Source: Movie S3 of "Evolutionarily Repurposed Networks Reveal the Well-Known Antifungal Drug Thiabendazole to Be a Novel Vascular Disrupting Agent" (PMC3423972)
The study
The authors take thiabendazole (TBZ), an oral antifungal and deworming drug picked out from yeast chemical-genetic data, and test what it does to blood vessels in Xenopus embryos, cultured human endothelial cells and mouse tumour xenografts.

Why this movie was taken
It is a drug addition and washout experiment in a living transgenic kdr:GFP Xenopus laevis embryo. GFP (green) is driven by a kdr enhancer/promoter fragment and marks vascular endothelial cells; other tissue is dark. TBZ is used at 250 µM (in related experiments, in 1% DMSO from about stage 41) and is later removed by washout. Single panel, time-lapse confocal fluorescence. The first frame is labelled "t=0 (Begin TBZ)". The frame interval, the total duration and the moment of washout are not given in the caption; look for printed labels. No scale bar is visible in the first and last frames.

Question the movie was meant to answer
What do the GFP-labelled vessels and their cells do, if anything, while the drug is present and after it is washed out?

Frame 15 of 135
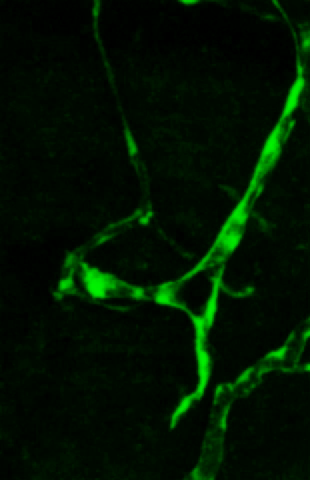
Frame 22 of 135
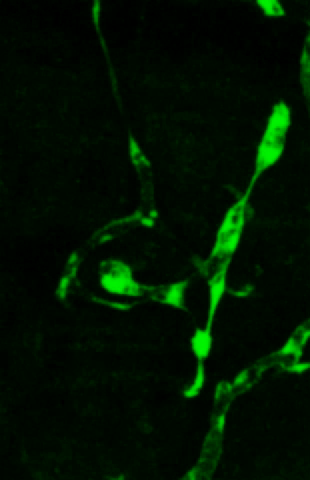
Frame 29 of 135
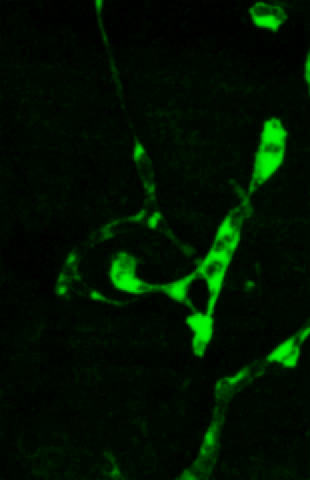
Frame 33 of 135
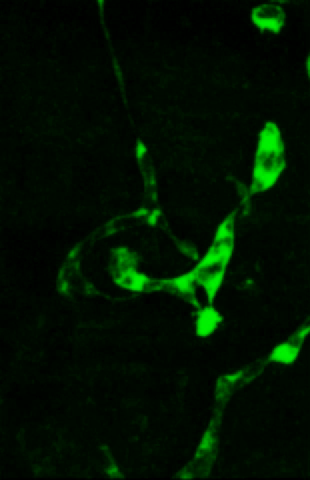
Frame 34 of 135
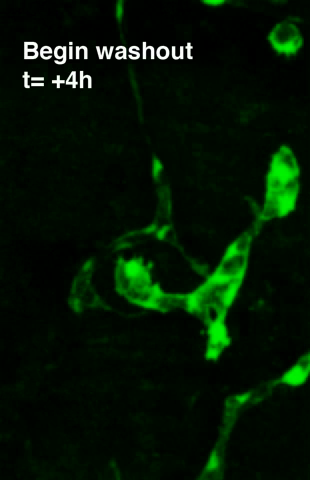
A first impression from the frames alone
Endothelial cells remake contacts at the broken branch point while TBZ is still present. Seen: the upper cord had parted by frame 22. A tapered bridge then rejoins side arm to trunk (23-29), broadens, and the gap shrinks to a slit by 33, all before the washout label at 34. Other sites (daughter vessel, trunk's upper tether) keep contracting meanwhile. Inference: adhesion may still work under the drug, so break-up could reflect excess contraction rather than loss of junctions; contraction may even drag separated cells back into contact. Local adaptation or a focus change could also explain it.

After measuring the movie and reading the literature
Thinned vessel corner closes again under drug
In a tadpole vessel being pulled apart by thiabendazole, one of three apparent breaks thinned to a nearly invisible strand and then closed up before the drug was removed, most likely because the cells there never fully lost hold of each other.

What cannot be tested comes first: this is a single-colour movie with no junction or membrane marker, no stacks and no inhibitor. It cannot show that cells let go and remade a contact, or what force closed the gap.

Thiabendazole makes these vessel cells contract, thin and round up. At the three-way branch point the upper cord thins at frames 20-21, looks open at 21-22, is a tapered bridge by 24-25, and the hole shrinks from 826 to 175 pixels between 27 and 33, before washout. That closure is seen at 1 of 3 apparent separations in this movie.

The claimed break is the weak part. The brightest threshold still joining the two sides falls from 84 to 16 at frame 21, then 22, 29, 28, 55, 36, 40, 62 and 98. Empty windows reach 15 at frame 21 and 14 at frame 22. Strong brightening shows a faint strand there. The lower limb falls to 13 and recovers along a visible thread. The same test detects a complete break at the trunk's top end, which drops to 8-10, background level, and does not rejoin. So the branch point probably stayed tied by a thin process, but one grey level at frame 21 is no proof.

Several results go against a wider claim. The side arm's left end keeps a faint signal of 13-21 and never closes robustly, so a leftover strand does not guarantee recovery. In the continuous-drug movie none of five separations I followed by eye closed lastingly; one thread brightened for a single frame and was lost. In Figure 6B a gap stays open until after washout. A nearby process fades and a sprout appears beside the bridge at the critical frames, and the connection value dips from 55 to 36 as it does, so a local depth change remains possible, although whole-field sharpness and position are steady.

The leading account, tethered cells drawn together as the branch point contracts, fits Figure S8, where branches under the drug gather into one mass and a thin link persists for hours, thickens, and is later gone. Combretastatin also gives retraction fibres and Rho-driven contraction, and thrombin-opened gaps close in culture. Contraction as the cause here is inferred.

The paper describes reconnection only after washout, yet its Figure 6A pictures this closure without comment. What remains new is one timed, measured example. A membrane label, a VE-cadherin reporter and stacks across frames 20-25 would decide whether contact was ever lost.

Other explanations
(1) True loss and remaking of contact under TBZ (the first reader's reading): 0.15. For: near-noise gap at 21-22, then a bridge tapering from the arm to a dim leaflet over 23-25. Against: faint strand throughout; the one complete break in this movie did not rejoin; 0 of 5 in Movie S2; in Figure 6B the gap at 3.1 h is still open at 4 h and joins only after washout. (2) Depth or brightness change makes a lasting bridge look broken, or cells overlap in depth: 0.2. For: the curl fades and the sprout appears beside the bridge at 22-28; the connection value jumps 55 to 36 at 25-26, when the sprout appears. Against: sharpness and position stable; steady hole closure; both limbs recover. (3) The neighbouring sprout supplies the upper bridge: 0.05. For: its tip lies at that site from 26. Against: the bridge forms at 23-25, and the lower limb recovers too. General adaptation to the drug is not supported: the daughter cell still rounds and blebs and the trunk tether stays thinned.

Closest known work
Nearest: PMC3423972 itself (opened): same drug, animal and field. It pictures the closure (6A) and branch coalescence with kept links (S8), but describes reconnection only after washout. What is left as new is only the timed, measured thinning and recovery of one branch point before washout. PMC4320108 (opened): thrombin opens a gap at a three-cell junction in HUVECs and lamellipodia close it; same idea of closing after contraction, but culture, another agent, minutes. PMC3404093 (opened): combretastatin A4 causes contraction, lost cell contact and thin retraction fibres; no rejoining in the passages read. PMC7303175 (opened): combretastatin-driven RhoA/ROCK contractility, junction disruption and blebbing; no rejoining in the passages read. PMC6119192 (opened): zebrafish junction-based lamellipodia form new junctions ahead of old ones; no microtubule drug. PMC7339229: abstract only, blebbing via GEF-H1/Rho/ROCK.

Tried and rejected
Whole-field drift or defocus as sole cause; the washout splice (closure precedes 34); saturation. A fixed-column gap test missed the arm corner at frame 20 and was replaced by a check. The a check null was contaminated at frames 19, 20 and 29. Generality within TBZ was tested and failed: 1 of 3 sites here, 0 of 5 in Movie S2, not in Figure 6B before washout. Complete parting is unproven, not disproved.

